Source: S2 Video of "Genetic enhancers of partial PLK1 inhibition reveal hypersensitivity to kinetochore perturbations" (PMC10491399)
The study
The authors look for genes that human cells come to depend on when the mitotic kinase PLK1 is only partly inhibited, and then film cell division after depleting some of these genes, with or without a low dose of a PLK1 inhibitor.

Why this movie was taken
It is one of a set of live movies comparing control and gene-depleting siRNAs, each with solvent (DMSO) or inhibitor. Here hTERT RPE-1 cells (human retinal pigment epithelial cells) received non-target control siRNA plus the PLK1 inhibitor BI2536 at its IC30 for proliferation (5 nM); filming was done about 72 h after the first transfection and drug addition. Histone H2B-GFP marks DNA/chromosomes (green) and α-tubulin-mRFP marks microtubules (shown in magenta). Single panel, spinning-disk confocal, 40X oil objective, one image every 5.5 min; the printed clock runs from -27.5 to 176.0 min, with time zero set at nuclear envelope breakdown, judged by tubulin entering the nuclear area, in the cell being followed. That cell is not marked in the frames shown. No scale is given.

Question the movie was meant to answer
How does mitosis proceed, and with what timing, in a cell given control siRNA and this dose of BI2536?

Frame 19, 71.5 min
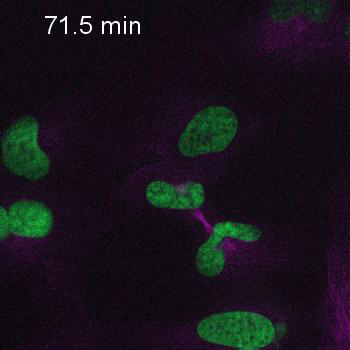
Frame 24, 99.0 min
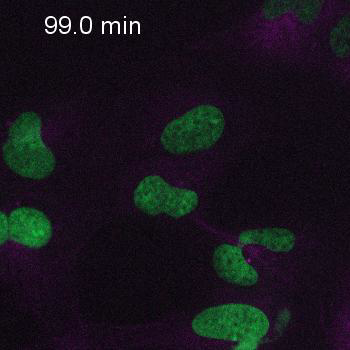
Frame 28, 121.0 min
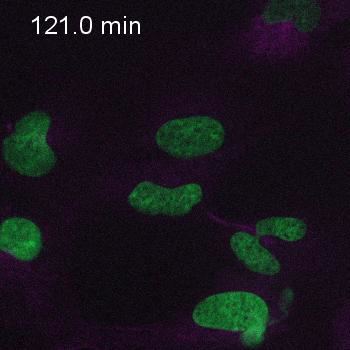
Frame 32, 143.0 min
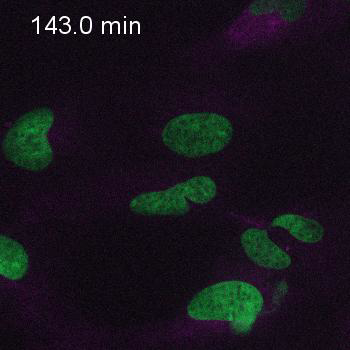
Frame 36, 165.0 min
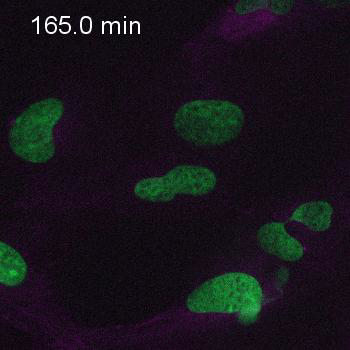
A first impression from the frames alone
One nucleus is drawn out into two lobes on a chromatin thread after visibly clean segregation. Seen: the re-forming nucleus is a curved bar at 60.5 min, a V at 66 min and a narrow-necked pair of lobes by about 99 min. From about 126.5 min it is two tapered bodies whose H2B-GFP link almost vanishes near 137.5 min, then returns as a fine thread that spans a longer gap at 176 min. No lagging chromosome or bridge is seen in this plane at anaphase. Inference: this may be a route to a near-binucleate or fragmented nucleus driven by forces on the nucleus in early G1, not by missegregation. If so, endpoint counts of abnormal nuclei after mild PLK1 inhibition would partly score nuclear mechanics. A DMSO cell also draws out a smaller lobe, so a drug effect is not established.

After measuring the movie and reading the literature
A newborn nucleus pinches into two joined lobes
After a division that looked nearly clean, one daughter nucleus narrowed, at the spot where the microtubules of the cell-to-cell bridge touched it, into two similar lobes joined by a fine DNA thread; similar pinched nuclei occur in three of six movies, but the match with the bridge did not hold in all of them.

What cannot be settled comes first. No movie disturbs microtubules, shows a Z-stack or labels the envelope, so the cause of this shape is untested.

What is seen: one of two daughters of this control-siRNA, 5 nM BI2536 cell does not rebuild a round nucleus. Its chromatin is a curved bar at 60.5 min, a V at 66 min, and a necked pair of lobes by about 95 min. Solidity falls from 0.90 to 0.62. The H2B link falls from 0.94 of lobe intensity at 77 min to 0.06 at 137.5 min, then returns at 0.12-0.33. The lobes are nearly equal in area. The jump between 121 and 126.5 min may include tilt, and a short arm trails from this mass at 44 min, so anaphase was not perfectly clean.

The first reader missed the tubulin. The bridge ends on the outside of the bend and a bright aster fills its hollow. Measured along the nucleus, neck and bridge contact coincide within 0.06 of its length in 10 of 10 frames; the sister, touched at its end, has no neck.

Does it generalise? A pinch into two large lobes occurs in 6 of 12 daughters in 6 movies: 5 of 6 with BI2536, 1 of 6 with DMSO. These are chosen movies with different siRNAs, so a drug effect is neither shown nor excluded. The bridge match is close in S5 only at first, approximate for one S8 daughter, and mostly fails in S7. One S5 daughter has mid-nucleus bridge contact without a neck. Bridge contact is therefore not a general rule.

The best account, inferred at about 0.45, is re-formation on a disc bent round the aster, with the bridge helping in some cells, followed by stretching. Late mechanical deformation and a hidden tether remain live.

The source follows this cell only to anaphase (Fig 4A). Fig 6A shows necked daughters in S7 while calling reassembly normal, and Fig 6C-D plot a small shape loss with BI2536 alone. S2C shows about twice as many bi/multinucleated control-siRNA cells with BI2536, presented as a cytokinesis effect. Whether lobed nuclei like this enter those counts is untested.

The kind of event is known: TPX2 excess in RPE-1 gives doughnut telophases round asters joined to the bridge without extra missegregation, and YB-1 loss gives lobed nuclei. What remains is a two-lobe, thread-linked variant and a caution about endpoint nuclear counts.

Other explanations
1. Late mechanical deformation of an already complete nucleus (spreading, actin, LINC), about 0.25. For: thinning continues about 50-70 min after the V and the gap grows at the end; bridge registration fails in S7. Against: the V is present at 66 min. May be a second step.
2. Trailing arm or hidden chromatin tether, about 0.2. For: trailing arm on this very mass at 44 min; source discussion says partial PLK1 inhibition gives laggards; one plane only. Against: arm gone at 49.5 min; lobes are 45:55, unlike a laggard's micronucleus.
3. Broad link out of plane, about 0.1. For: abrupt 121-126.5 min drop. Against: progressive thinning before it and a thread later.
Separate question, drug effect: cannot tell. For: 5 of 6 BI2536 daughters pinch against 1 of 6 in DMSO (unpaired count, one-sided Fisher about 0.04, two-sided 0.08, but sisters are not independent and movies were chosen); Fig 6C-D solidity and circularity lower with BI2536 alone. Against: one SKA1-siRNA DMSO daughter pinches; siRNAs differ between movies; only one control-siRNA DMSO cell.

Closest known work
Nearest: PMC7072206 (opened). TPX2 excess in hTERT RPE-1: decondensing chromosomes in a doughnut round astral microtubules that appear connected to bridge microtubules, centrosome in the hole, no rise in bridges or laggards. Same: cell line, stage, aster-plus-bridge geometry. Left as new: two near-equal lobes on a thread, followed for 110 min, with mild PLK1 inhibition in place of TPX2 excess.
PMC4350100 (opened): YB-1 knockdown in HeLa; lobulated nuclei from misplaced microtubules at telophase, reduced by 10 nM nocodazole. Differs: cell, cause, form.
PMC12863304, PMC8765745 (openings only): paclitaxel and nuclear breakage or deformation outside mitosis.
PMC5814256 (opening only): PLK1/CDK1 and envelope assembly on lagging chromatin.
PMC10491399 (source, opened): plots the shape endpoint.

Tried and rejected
Frame repeats, saturation and background drift: not the cause. A single threshold would have called the lobes separate from 126.5 min, so a bottleneck measure with null paths was used; its neck width of 0 after that is a threshold effect. General claim that necks sit where the bridge lands: dropped after a check (S7 disagrees; S5 sister has bridge without neck). My earlier statement that lobing in DMSO speaks against a PLK1 role: narrowed, because the count is 5 of 6 against 1 of 6. A check limits: masks merge in S8 frame 44 and with a neighbour in S7 frame 28; frame 50 of S8 has weak bridge contrast; the neck search covers only the middle 60% of each nucleus, so S1's small distal lobe is outside it. Searches gave nothing closer.

